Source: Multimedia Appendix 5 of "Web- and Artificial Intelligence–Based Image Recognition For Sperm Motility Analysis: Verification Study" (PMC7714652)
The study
The authors test a home sperm motility system (Bemaner), in which a microscope and microfluidic module is fitted to a smartphone, videos are uploaded to a cloud server, and an image recognition algorithm computes total sperm concentration, motile sperm concentration and motility percentage. These outputs are compared with grades given by a male-fertility expert to 47 deidentified videos.

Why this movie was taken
It is one of six example videos, one for each step of the expert's 0-5 scale, which is based on the number of motile sperm in the field of vision. It shows human semen, liquefied for 30 minutes and held between two biochip cups in a space 10 micrometres deep, meant to hold a single layer of sperm. No fluorescent marker or stain is mentioned. Single panel: a bright round field on a dark background. No clock or scale bar is visible in the supplied frames; frame interval and donor details are not given.

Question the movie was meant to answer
How many of the sperm in the field are motile, and how much of the field do the motile sperm occupy?

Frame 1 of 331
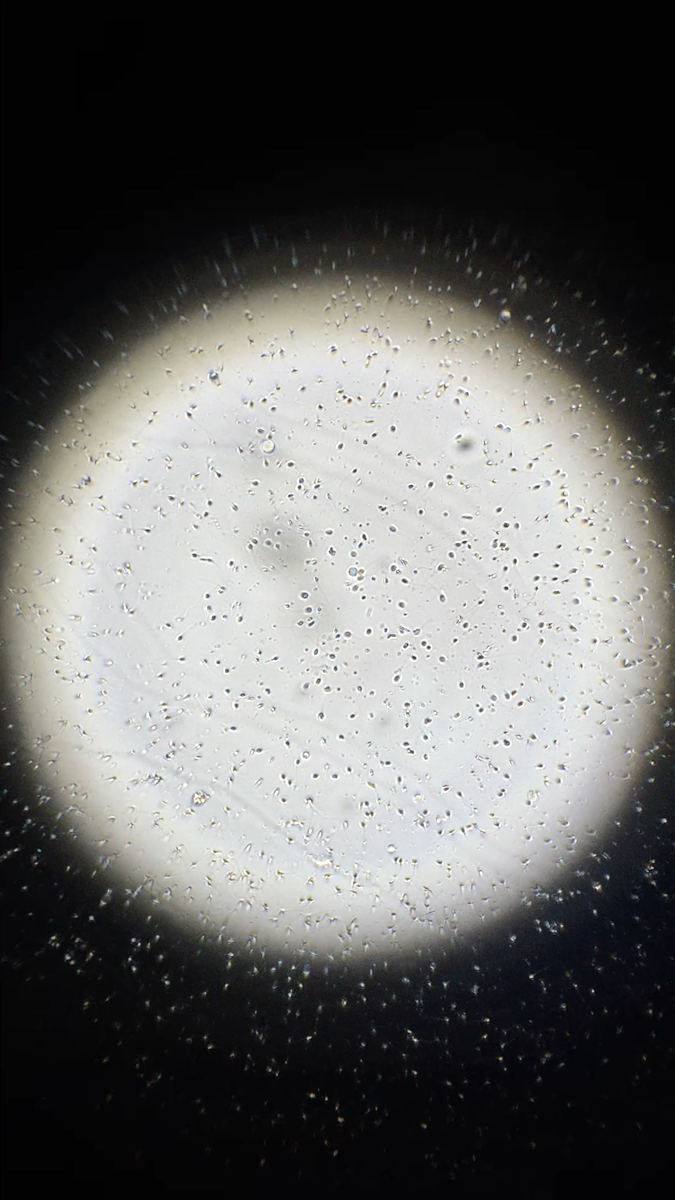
Human sperm fill this 10 µm layer of liquefied semen, and what is being tested is how many of them can swim. Each cell packs condensed DNA into a head a few micrometres long, seen here unstained as a compact, refractile oval. Behind it, a midpiece of mitochondria leads into a flagellum, where dynein motors burn ATP to slide microtubule doublets and send bending waves toward the tip. That beat pushes the cell forward, and in such a shallow chamber it should swim mostly in the plane of view. Swimming also depends on the fluid: after ejaculation, prostate-derived proteases, chiefly PSA, cut the semenogelin gel and free the trapped sperm.

The sample is rich in cells: hundreds of heads lie mostly singly, with some close pairs and small groups but no large clumps, as expected of well-liquefied semen. Some heads show a short stretch of tail, though most flagella are too thin to resolve. Sperm continue into the dark surround, where they show by scattered light, so the population extends past the bright disc. A few round bodies could be immature germ cells, shed cytoplasm or leukocytes, or debris; the central one is only about 1.3 head lengths across, which is small for a leukocyte. Abundance says nothing about motility; one frame cannot separate swimmers from immotile or dead cells, so displacement in later frames must decide.

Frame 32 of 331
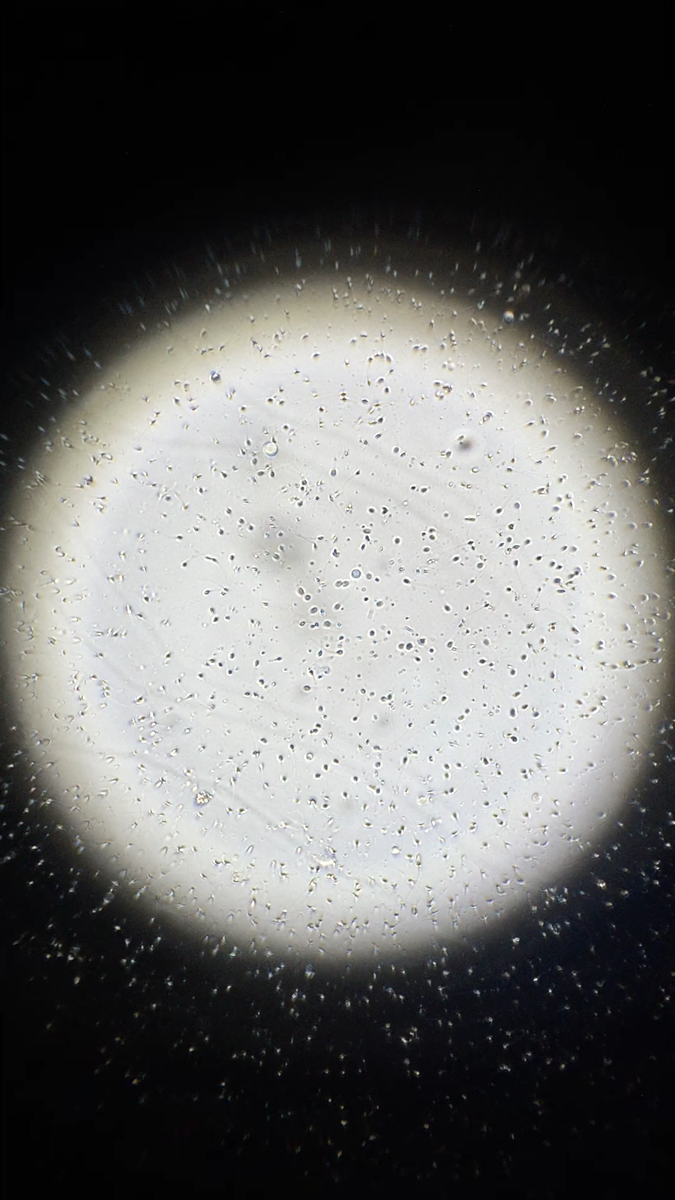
Many of these sperm are swimming, but a comparable share stays put. Of about 240 head-sized bodies that could be followed over the first twenty frames, some 44% travel more than a head length, typically a little over two head lengths along nearly straight paths, while nearly 40% hardly move. Around the large round cell near the centre, several heads have left and others have arrived. The round cells, which have no flagellum, act as a built-in control, shifting only slightly and together. Bulk flow would carry them along with the sperm, and Brownian jitter is too small for such paths, so flagellar beating is the best explanation.

Swimmers head in all directions, with a mild excess opposite to the slow drift of the round cells, and the density of heads stays similar. The static heads lie among the swimmers, and a small group just beyond the lower right rim also keeps its place. These may be dead, stuck to the chamber or beating without progress. Motile cells are thus widespread, but without a time scale their speed cannot be stated.

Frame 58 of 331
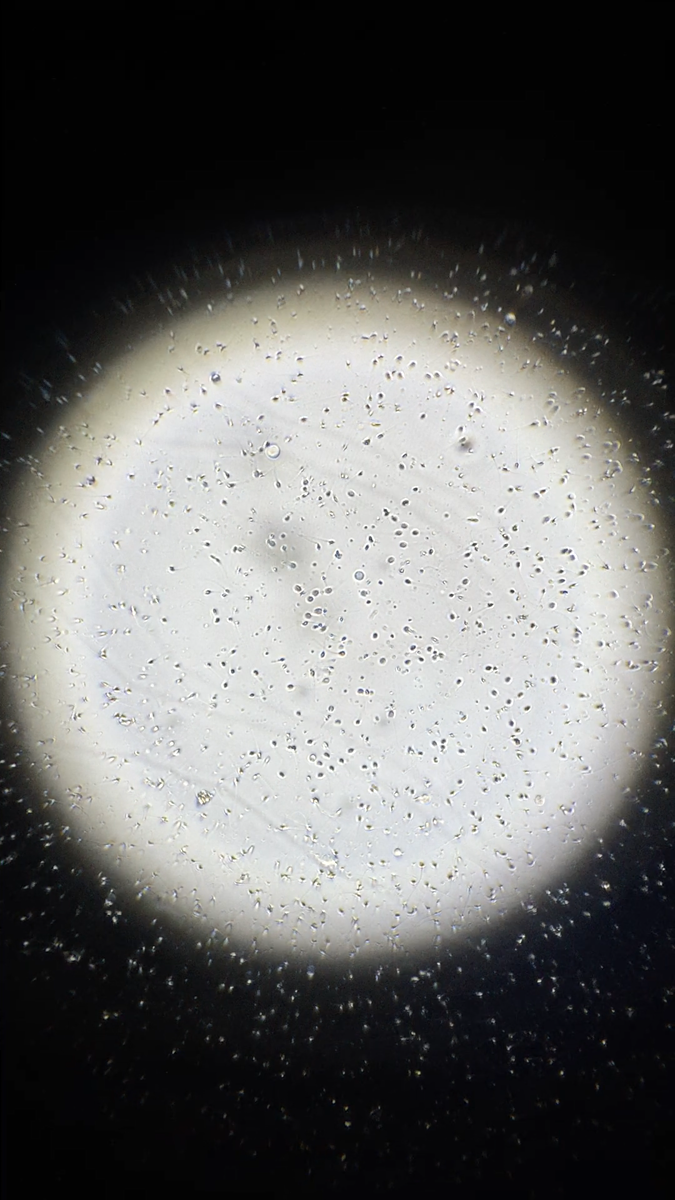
The sperm that can swim keep swimming at the same pace, a little over two head lengths in twenty frames, while the round cells shift by less than about a head's width. At this scale viscosity dominates and a sperm stops almost at once when its flagellum stops, so continued displacement means the tails are still being powered. Other work indicates that human sperm draw much of this ATP from glycolysis along the tail, fed by seminal fructose, alongside midpiece respiration; this movie cannot separate the two.

Swimmers gather and disperse locally: the area around the central round cell has a new arrangement, and a small group has formed lower in the field. These are probably chance meetings in a dense layer, since no large agglutinated clump builds up. Roughly four in ten head-sized bodies, however, hold nearly the same place, including close pairs and several sperm with a visible tail, and the group beyond the lower right rim does so too. Overall density looks similar, with no visible decline in activity.

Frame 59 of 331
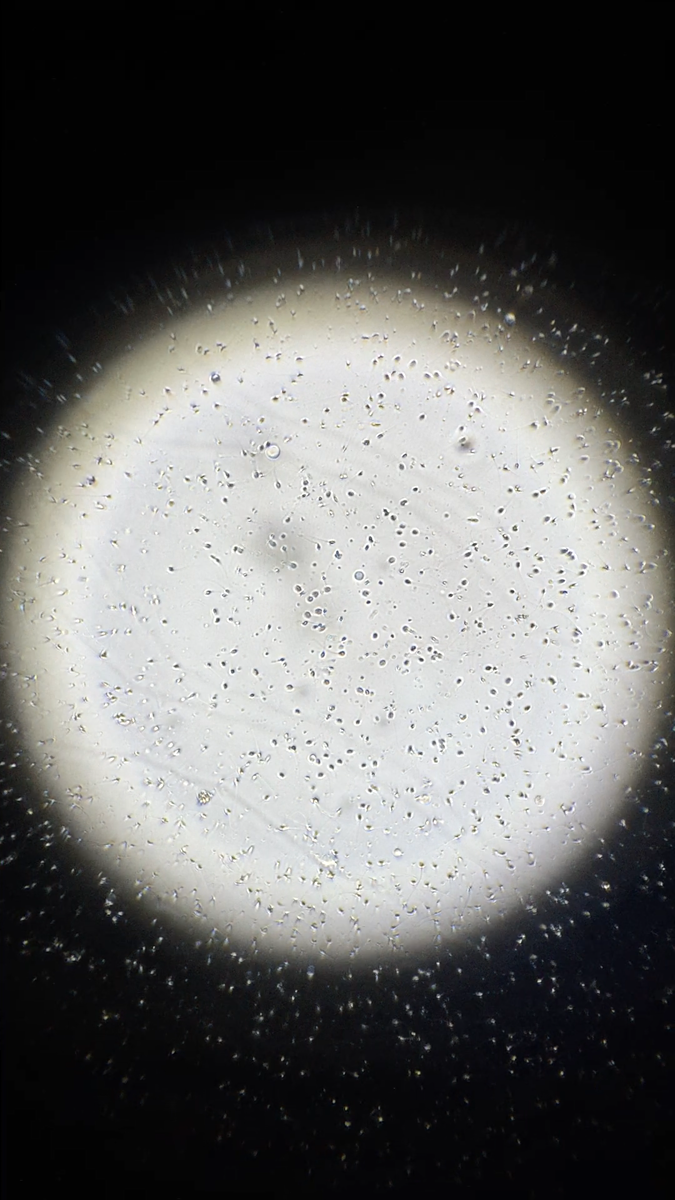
Between these consecutive frames the sperm hardly moved. Nearly every head in the left half of the field can be matched to itself, including the group beside the central round cell, which keeps its arrangement. A few single heads seem to shift by a fraction of a head length without a shared direction, while the round cells hold still; steps this small are close to the limit of what can be measured here.

That fits cells that advance little by little with each tail beat. In other studies progressive human sperm cover a few tens of micrometres per second, so at an ordinary video rate, which is only assumed here, one frame would bring about a micrometre of travel, against a head roughly 4–5 µm long. The rearrangements seen earlier were therefore probably built from many such steps. A still head here could be a slow swimmer, a cell pausing or an immotile one, so this pair neither raises nor lowers the motile fraction.

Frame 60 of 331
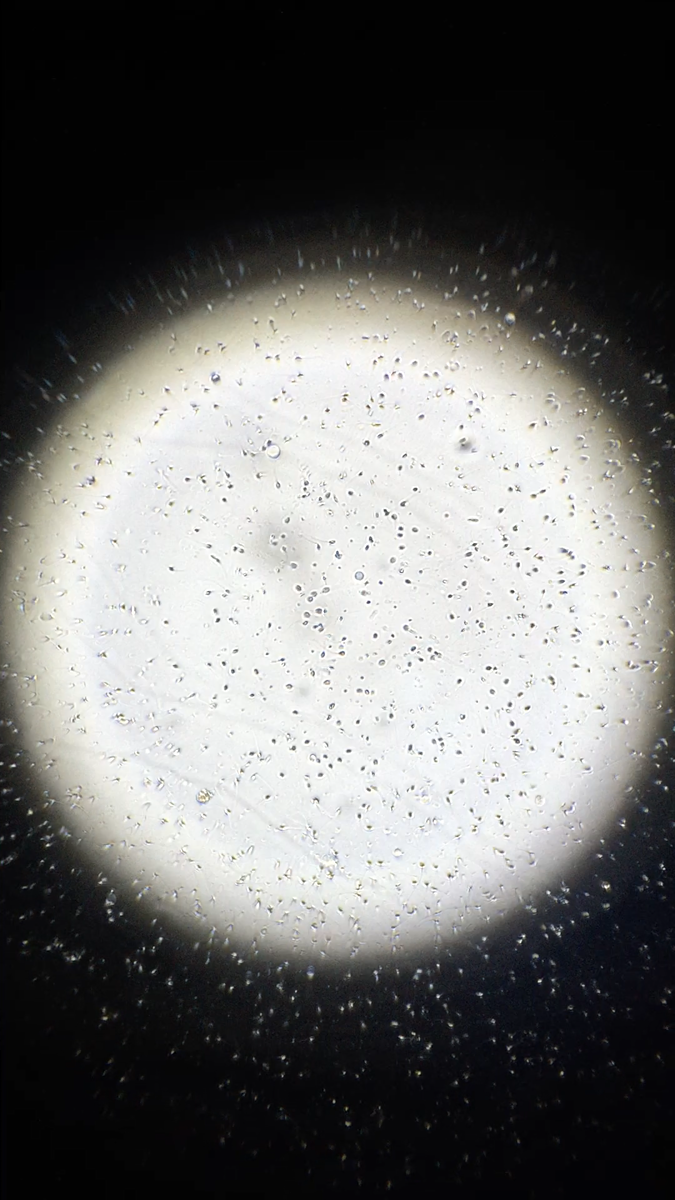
The sperm again barely advance over a single frame, so nothing visible has changed in how they swim. Nearly every head can be matched to itself, including the cluster beside the central round cell and the loose pairs around it. The few apparent shifts are a fraction of a head length, have no shared direction and are no larger than in the previous pair. The round cells stay put, so the fluid is not carrying the population along.

The heads look slightly smaller and paler only because the image brightened as a whole; cells have not shrunk or left the layer. Some sperm, including one close to the central round cell, show a length of tail held in much the same line as before. That does not show that the tail is idle, since a small bend could go unresolved. The motile fraction still has to be judged over longer intervals.

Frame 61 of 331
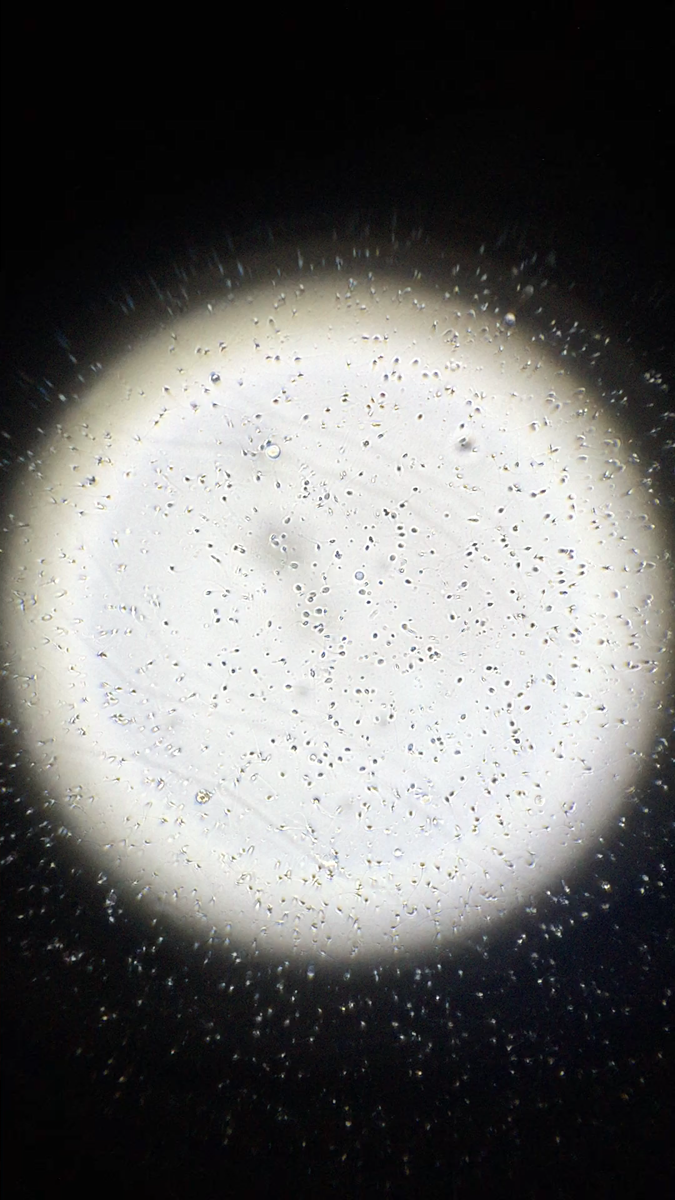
The sperm again make only tiny steps, so this interval does not change the picture of how they swim. Nearly every head can be matched to itself, including the cluster beside the central round cell. A head just below that cell seems to edge toward it by less than half its length while the cell stays still, which would fit self-propulsion but is close to the measurement limit.

A sperm near the central cell still holds its visible tail in much the same line. In other studies human flagella beat roughly 10–20 times a second, so at an ordinary video rate, again only assumed, a beating tail should usually change shape between frames. This cell is therefore probably immotile or only weakly beating, though the unresolved tail tip could still move. Heads look darker again as the image dims, which supports an exposure effect rather than changing cells.

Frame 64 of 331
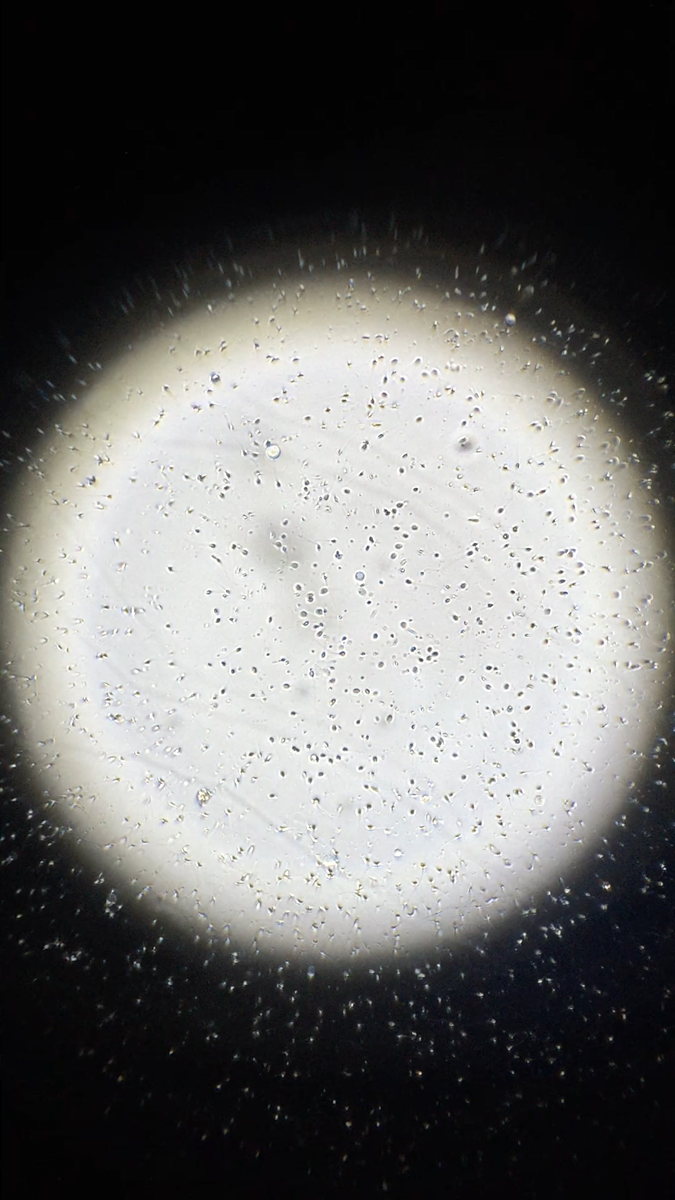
Over three frames the sperm's small steps begin to add up. Some spacings between neighbours have changed, notably in the short column of heads to the right of the central round cell and the loose group below and to its right, by up to about a head length. The head just under the central cell again appears closer to it while that cell stays still, making self-propulsion more likely than a measurement error, though crowded heads could be mismatched. Independent swimmers should produce this kind of local, uncoordinated change.

Many other heads barely move. The cluster on the other side of the round cell largely keeps its shape, and the sperm below it still holds its visible tail along much the same line, as do others farther left. Several successive views without an obvious bend strengthen the reading that these cells are weakly beating or immotile, although similar beat phases could hide motion. Swimmers and nearly static sperm thus share the layer, but this interval is too short to give their proportions.

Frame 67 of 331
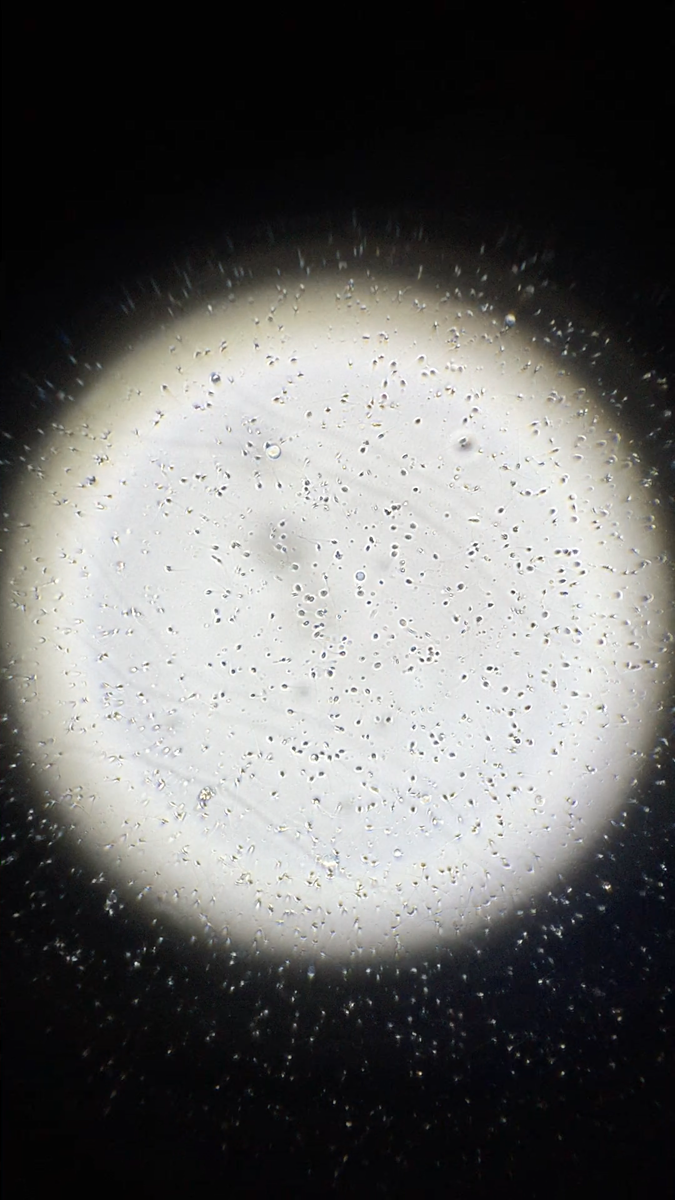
The sperm keep advancing independently, and their short steps again add up to about half a head length for the faster cells. The cluster beside the central round cell, which had largely kept its shape, loosens slightly because some of its heads move off while others stay exactly where they were; the round cell stays put. It is therefore probably a mixture of ordinary swimmers passing through and non-progressing cells, not one bound clump, though matching heads in the crowd is uncertain.

Sperm outside the bright disc also mix moving and static cells. Beyond its lower rim, some scattering points change spacing while others, including the persistent group near the rim, hold their places. Some points also brighten or fade, probably as flattened heads turn and scatter light differently, so a flash alone does not show travel. Motility thus probably extends beyond the bright field, but this interval cannot give the motile fraction.

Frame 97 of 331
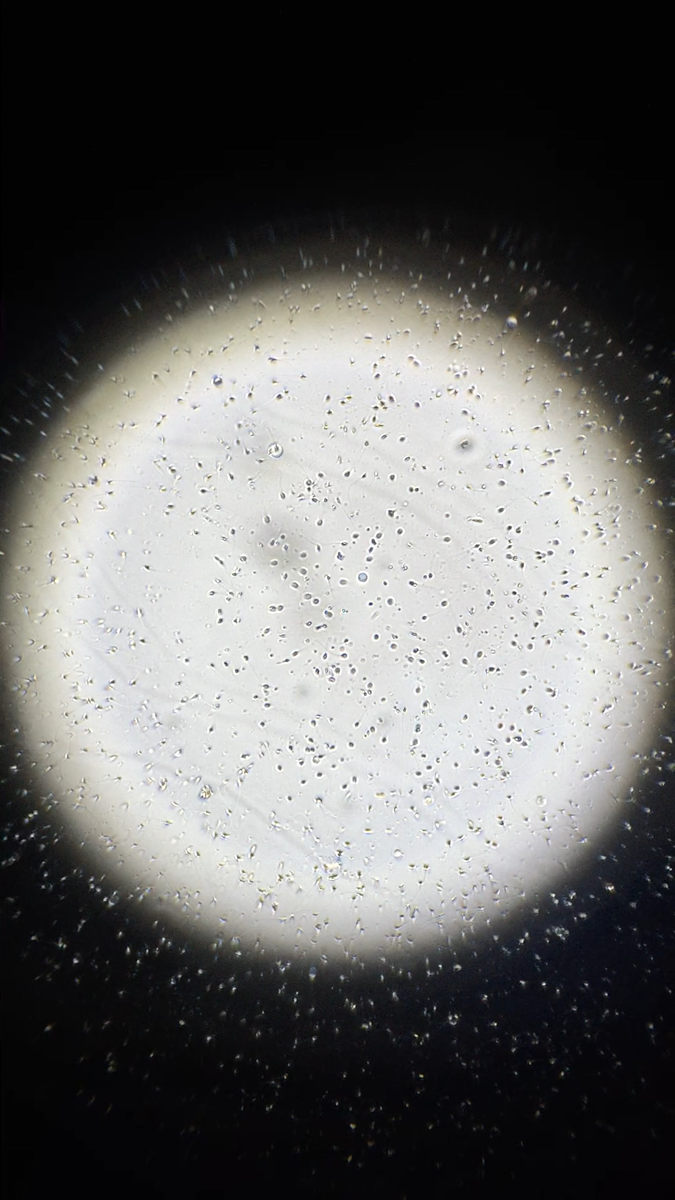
The sperm swim far enough over this interval to break up their local groupings, supporting the reading that many are truly motile. The cluster beside the central round cell disperses as its swimmers leave, but several of its heads remain in place. On the other side the short column of swimmers breaks up, and a slanting row stands nearer the cell: its two middle heads have not moved, and passing sperm have joined them at the ends. The round cells move together by less than a head's width, so fluid drift cannot explain this. The dispersal argues against antibody-linked clumping.

A large non-progressing fraction remains, about four in ten of the head-sized bodies. Toward the lower right of the bright field a dark head keeps its place while swimmers collect around it, and the group beyond that rim persists. Such cells may be immotile, or tethered by head or tail and beating without progress. Swimmers are spread over the whole bright field with no slowing. Their headings are scattered but lean mildly in one direction, opposite to the slow drift of the round cells.

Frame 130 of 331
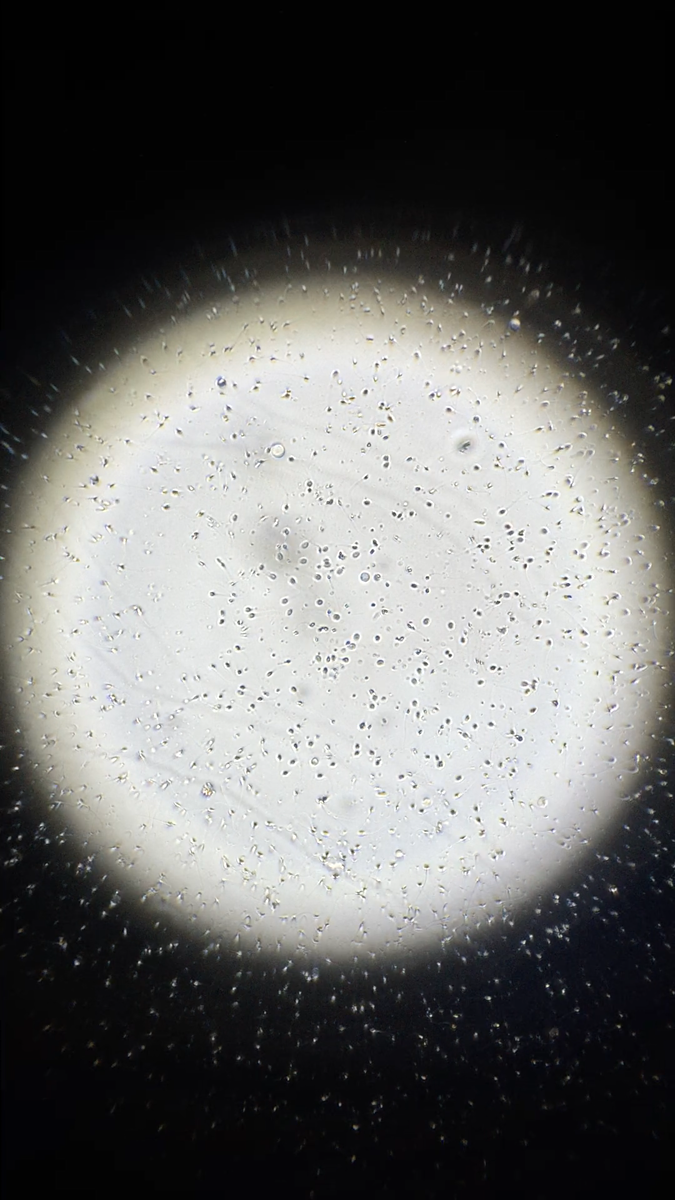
The motile sperm keep swimming at a steady pace, weaving through neighbours that do not move. Swimmers leave the ends of the slanting row beside the central round cell, and its two static heads remain; a new loose group gathers on that cell's other side, and one swimmer now lies almost against it. The round cells again move together by less than a head's width, so the sperm are still propelling themselves. In fresh semen, other work finds that seminal plasma factors hold back capacitation, so steady progressive beating is more likely than hyperactivated thrashing; the nearly straight head paths fit this, though the flagella are too poorly resolved to check.

The swimmers that had collected around the dark head toward the lower right have moved on, and that head itself hardly moves, so it is probably immotile or tethered. Beyond the rim, the core of the persistent group also keeps its arrangement while other cells pass beside it. Close company in this layer is thus often a mixture: mobile sperm pausing in nothing, simply passing cells that are held or dead.

